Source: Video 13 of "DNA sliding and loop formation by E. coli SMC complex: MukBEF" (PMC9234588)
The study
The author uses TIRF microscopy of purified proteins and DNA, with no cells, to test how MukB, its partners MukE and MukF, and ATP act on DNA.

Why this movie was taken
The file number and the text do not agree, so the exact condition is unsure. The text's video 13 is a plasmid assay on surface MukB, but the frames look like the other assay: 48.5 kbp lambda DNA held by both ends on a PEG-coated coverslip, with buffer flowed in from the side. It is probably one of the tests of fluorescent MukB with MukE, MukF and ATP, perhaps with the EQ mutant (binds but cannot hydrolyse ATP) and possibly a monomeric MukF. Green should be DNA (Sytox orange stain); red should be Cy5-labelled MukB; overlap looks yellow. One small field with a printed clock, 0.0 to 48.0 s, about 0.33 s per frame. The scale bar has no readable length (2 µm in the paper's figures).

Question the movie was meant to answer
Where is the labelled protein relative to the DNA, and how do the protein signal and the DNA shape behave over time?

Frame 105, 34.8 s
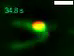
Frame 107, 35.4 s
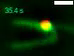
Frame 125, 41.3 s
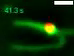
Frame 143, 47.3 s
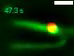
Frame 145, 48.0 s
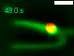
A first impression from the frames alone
The DNA length budget leaves little for the knot if the strand beyond it is a loop. Seen: at frame 125 the two visible arms together span roughly five and a half scale bars by eye, and the third strand adds at least about one bar before leaving the field. Established: 48.5 kbp of B-form DNA is about 16.5 µm long, and a flow-stretched molecule shows less than its contour. Inference, only if the bar is 2 µm as in the paper's figures: the arms take about 11 µm or more, and a loop reaching the edge would take about 4 µm more. That leaves very little for a knot that is far brighter than the arms and saturated. The knot may therefore hold DNA from more than one molecule. Dye intercalation lengthens DNA and loosens this limit, and the bar length is unconfirmed.

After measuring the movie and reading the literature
DNA length does not settle a second molecule
The visible DNA nearly uses up the length of one lambda molecule, but the one other looped molecule I could measure looks almost as long, so the sums alone cannot show whether the bright knot holds DNA from one molecule or two.

What is missing comes first. Counting DNA in this knot needs unclipped data, a wider field and bare lambda in the same flow. The movies I opened give none of these, so whether the knot holds one DNA or two is untested.

The first reader's measurement is right. mmc13 is Video S11, the molecule of Fig. 3E: MukB-EQ with MukE, MukF and ATP at ~1 pN, bar 2 µm. At frame 125 the arms total 5.5 bars, 10.0-11.0 µm. Over frames 112-145, counting the third strand twice, as a loop, gives 14.1-15.5 µm; counting it once gives 12.0-13.2 µm. The strand runs out of the field in 50 of 51 extended frames. The paper's contour of 16.3 µm should span 13.7 µm at 1 pN by my calculation. The budget is tight before the knot is counted.

That does not show a second molecule. In the one comparable movie, mmc11, a loop whose tip stays in view gives 14.2 µm, also over 13.7 µm. Force error, scale or dye lengthening could explain both (inference). This control is weak: one molecule, wild-type protein, with another branch overlapping one arm. Total light is no help: here it is 18.6-21 µm or 9.8-10.8 µm depending on which arm is the unit, and it shifts similarly in mmc11.

Two measurements go against the simple loop. The third strand matches one lower-arm strand (median 1.06) and exceeds 1.5 times it in 0 of 51 frames, while the mmc11 loop is 1.9-2.3 times its dim arm and 1.3-1.6 times its bright arm. The upper arm is more than 1.5 times the lower in 51 of 51 frames; four U-shaped DNAs in mmc12 differ by 1.09-1.28. A second DNA near the upper arm, with its free end trailing, would give both.

Two measurements go against that rival. The upper excess starts at ~1 at the tether and rises steadily, unlike two strands sharing a tether, and the arms of mmc11 also differ, by ~1.45 times. Height in the TIRF field is unknown. The strand is not tied to the spot at the right edge: its free tip shows in frames 66 and 105.

The paper labels the strand a loop and gives no DNA budget. Cohesin joining two lambda DNAs, one hanging, is published (PMC6881171). Only the MukBEF case would be new, and one molecule does not establish it. I put the author's loop at about 60% and two joined DNAs at about 27-30%.

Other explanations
(1) A second, singly tethered DNA lies near the upper arm, is held at the knot, and trails a free end. About 30%.
For (measured): upper arm ~2x lower in 51 of 51 frames and third strand ~1x lower; four U-shaped DNAs in mmc12 have arm ratios of only 1.09-1.28 (hand-picked, partly clipped).
Against (measured): the upper excess is a gradient starting at ~1 at the tether, not the constant doubling expected if both DNAs start there; the arms of mmc11 also differ, by ~1.45x. Against the upper arm as the unit, total light is only 9.8-10.8 µm, so light does not require extra DNA. No movie shows the second DNA arriving.
(2) Third strand belongs to the object at the right-edge spot: ~3%. Against: free tip and dark gap in frames 66 and 105.
(3) Two DNAs crossing or lying side by side without protein holding them: ~7%. Against: the strand returns to the knot on relaxation. A neighbour overlapping in the field is not excluded.
Contributing factors, not exclusive rivals: bar nearer 1.8 µm, force error, DNA lengthened by Sytox Orange (tension-dependent intercalator, PMC4557362 abstract).

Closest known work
PMC9234588 (opened): this same molecule, called a loop in one DNA; no DNA budget.
PMC6881171 (passages opened) is the nearest for the bold reading: cohesin with Scc2/4 and ATP bridged two Sytox-stained lambda DNAs in 8 of 10 trials, and half of one DNA could hang from the bridge. Same kind of structure; differs in SMC and in placing two known DNAs. What would be new is only the MukBEF case, and it is not shown here.
PMC12865461 (passages opened): yeast condensin as an intermolecular crosslinker, not MukBEF.
PMC13539107, PMC8934648, PMC4557362: abstracts only.

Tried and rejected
Bar clearly shorter than 2 µm: rejected; Fig. 3E legend and camera pixel size agree within ~10%.
Third strand linked to the right-edge spot: rejected.
Light total as evidence either way: dropped. It changes about twofold with the arm chosen as unit, and in mmc11 with the cut-off at the overlapping branch. My first control value, 19.3 µm, included part of that branch.
Arm asymmetry as proof: suggestive only.
Line width as a scale check: uninformative.
mmc8, mmc12, mmc14 as a bare-length standard: mmc8 not stretched, the others crowded with no readable bar. mmc10: a bulb but no measurable loop.

